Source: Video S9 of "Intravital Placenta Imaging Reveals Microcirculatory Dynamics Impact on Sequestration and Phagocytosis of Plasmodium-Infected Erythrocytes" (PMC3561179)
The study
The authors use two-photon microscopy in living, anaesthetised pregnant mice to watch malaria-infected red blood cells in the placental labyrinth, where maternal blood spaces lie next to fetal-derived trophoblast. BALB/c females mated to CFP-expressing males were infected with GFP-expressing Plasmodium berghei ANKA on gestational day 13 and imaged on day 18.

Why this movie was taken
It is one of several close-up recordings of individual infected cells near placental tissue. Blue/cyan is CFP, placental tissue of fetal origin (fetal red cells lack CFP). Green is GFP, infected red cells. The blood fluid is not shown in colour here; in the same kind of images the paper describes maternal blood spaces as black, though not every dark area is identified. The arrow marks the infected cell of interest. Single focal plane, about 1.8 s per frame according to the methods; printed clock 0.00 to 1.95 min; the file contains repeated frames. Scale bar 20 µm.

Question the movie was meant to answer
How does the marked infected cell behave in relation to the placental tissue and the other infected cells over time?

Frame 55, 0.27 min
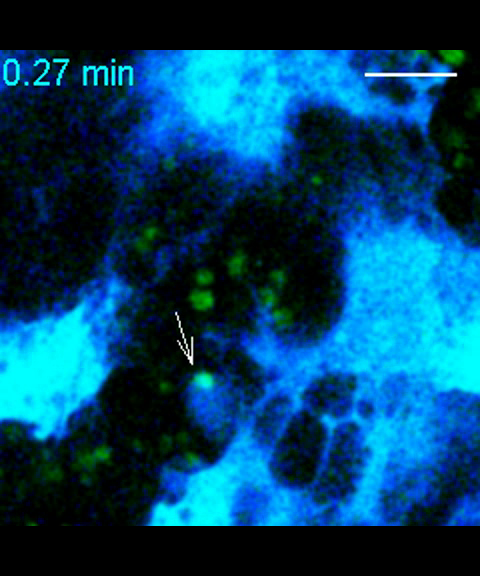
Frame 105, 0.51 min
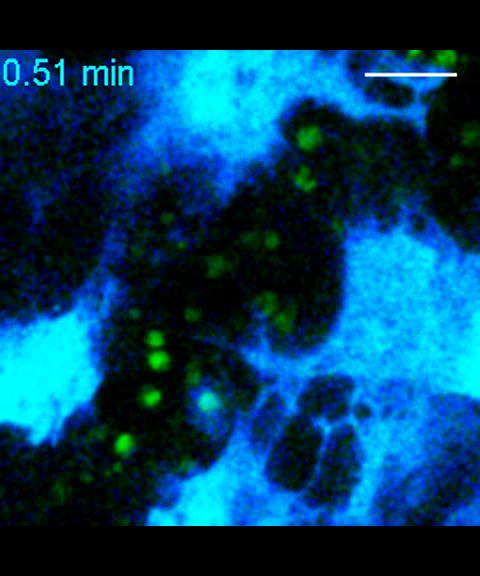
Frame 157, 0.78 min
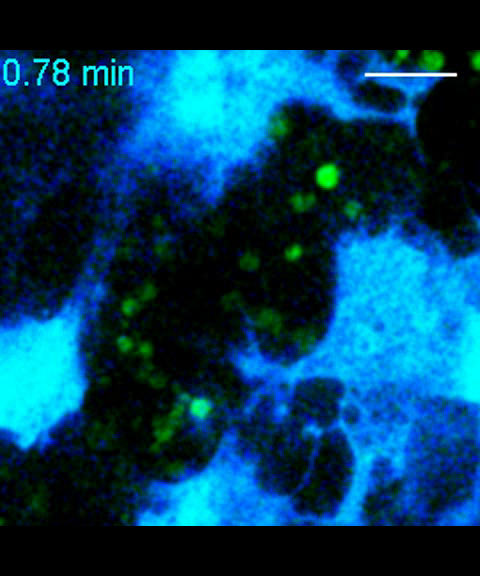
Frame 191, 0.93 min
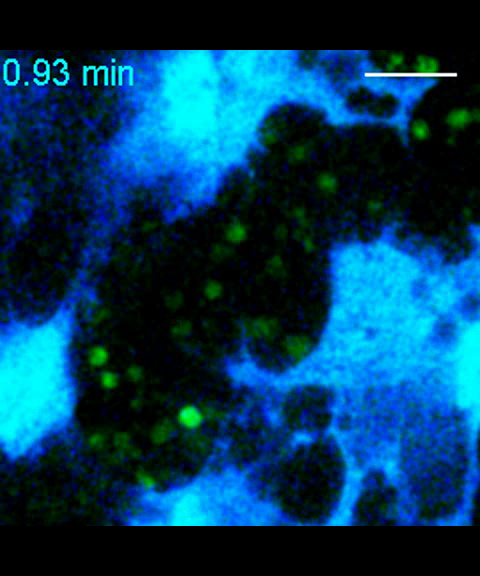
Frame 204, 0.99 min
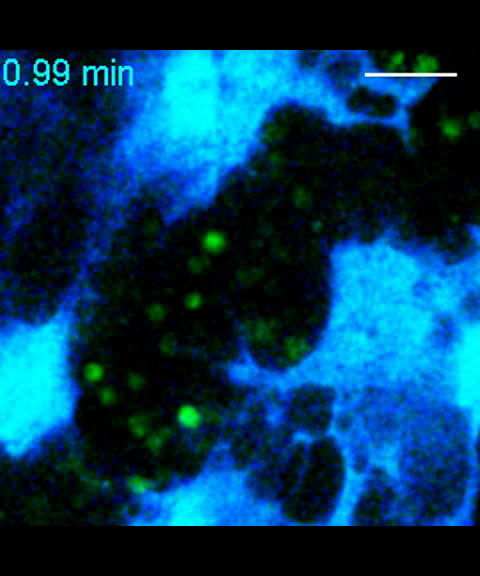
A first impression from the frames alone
An unmarked infected cell brakes and stops in a trophoblast notch while a bright cell passes it. Seen: one GFP-positive cell comes in from the upstream end at about 0.39-0.48 min at roughly 2-3 µm/s. It slows along the upper trophoblast edge and from about 0.60 min barely moves beyond tissue drift, until it fades near 0.84-0.90 min. Between 0.72 and 0.84 min the bright upstream cell crosses the same part of the space at about 2.5 µm/s. Inference: this second arrest happens in the upstream flow, away from the spur, so shelter behind the spur cannot explain it. It may be wall adhesion or a small notch acting as a flow pocket. The notes do not describe it, and it may be a cleaner arrest than the arrowed one.

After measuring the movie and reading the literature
An infected cell stops in a placental notch
In a living mouse placenta, one unmarked malaria-infected red cell slows and comes to rest against the tissue wall in a small notch while other infected cells keep moving; a second movie of the paper shows the same site and another cell at rest in that notch, but there the blood around it had nearly stopped too.

Nothing in these recordings measures plasma in the notch or contact in depth, so the cause of the stop is untested. The stop itself is seen, in one cell.

That cell enters along the upper wall at 2.5-3.0 µm/s, brakes over about 9 s, and from 0.63 to 0.78 min moves at 0.14-0.28 µm/s. Most of that is the tissue edge retreating; relative to the edge it creeps 0.03-0.06 µm/s. The bright cell passes at 2.2-3.3 µm/s, though 10-12 µm from the wall. Closer controls, a dim cell on the same wall and one by the opposite wall, move at 2-3 µm/s. The contrast is not absolute: the dim cell slows to 1.5-1.9 µm/s below the notch, and an earlier cell drops to 1.7 µm/s at the wall, then leaves. The fade is probably loss of focus; weak green stays until about 1.08 min.

Video S7 shows the same site. Later S9 frames match early S7 frames at a CFP correlation of 0.95-0.99, against 0.40-0.79 for controls, and notch, two-holed bridge and spike agree by eye. The arrowed S7 cell comes to rest in this notch, at first within a few µm of the S9 cell's place. So of three cells seen to reach the mouth, two stayed and one passed; this is not a systematic count.

I favour a slack-flow bay for the S9 cell, because it brakes before it is apposed, but only modestly over adhesion. S7 does not decide it. There the neighbours fell from 0.72 to about 0.2 µm/s, and the notch cell was no slower than they were. Its rest could be plain loss of flow. For the same reason S7 alone does not show attachment resisting flow; that says nothing about S8, which the paper also cites and I did not track.

The paper describes this kind of event, plots the S7 cell (Fig 7A, D) and shows the S9 notch cell unmarked in Fig 7C at 41.4 s. The Fig 7F traces, read by eye, do not match it. The nearest opened paper is the source itself; PMC4881162 is more distant. What is left as new is one undescribed stop beside moving cells, the shared site, and the slow neighbours in S7. I score it as a new case of a known kind. A plasma tracer and z-stack at such a notch, following uninfected cells too, would separate shelter from binding.

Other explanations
1. Wall adhesion (rolling, then contact), about 35%. For: the cell keeps to the retreating edge within 0.03-0.06 µm/s, gap about one radius, and others still move. Against: slowing starts µm before in-plane contact. Contact above or below the plane cannot be excluded; no test here separates binding from rest.
2. Motion or focus change in z, about 12%. For: CFP haze clears, the cell fades from 0.72 min. Against: steady brightness through braking and the first seconds of the stop.
3. General fall in flow, about 6% for the S9 cell. Against: others move at 2-3 µm/s to about 0.87 min. For: cells slow to 1.5-1.9 µm/s from about 0.93 min, and later channel medians are 0.7-0.9. For the S7 cell this is the leading rival.
4. Two cells joined by mistake: below 2%.
5. Shelter behind the spur by the arrowed cell: unlikely, as the notch is tens of µm upstream (judged by eye).

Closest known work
PMC3561179 (opened; the source) is the nearest: an infected cell slowing to a standstill at trophoblast in S7, explained by attachment. New here: one further, undescribed cell in S9 that stops beside moving cells, the identity of the S7 and S9 sites, and the near-stop of S7's neighbours. PMC4881162 (opened in passages): ex vivo perfused human placenta, many VAR2CSA-expressing cells in the intervillous space rather than on syncytiotrophoblast; it cites the source for low-flow accumulation. Differs: human, fixed sections, no live tracking. Not opened, search results only: PMC3665641 (cytoadherence under flow in vitro) and PMC4894411 (engineered vessel shapes). Five searches showed no other intravital tracking of single cells in a placental wall notch.

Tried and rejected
Joined tracks: rejected. Stop made by tissue drift: rejected, near-static relative to the local edge. All near-wall cells stop: rejected, though some slow. Departure at 0.84-0.90 min: not supported. S7 as independent proof of adhesion or of shelter: rejected, the field slows too. Automatic linking in S9 gave many false slow links or too few, so hand-checked tracks were used; this means no systematic count of notch visits exists. Weaker site matches, 0.57-0.80, occur for the first S9 frames or the last S7 frames, as focus and tissue change, with best scale 0.9 or 1.1. The S7 track was run back from a seed at 109 s; before about 45 s its identity is not secure (peak falls to 29 at the start).

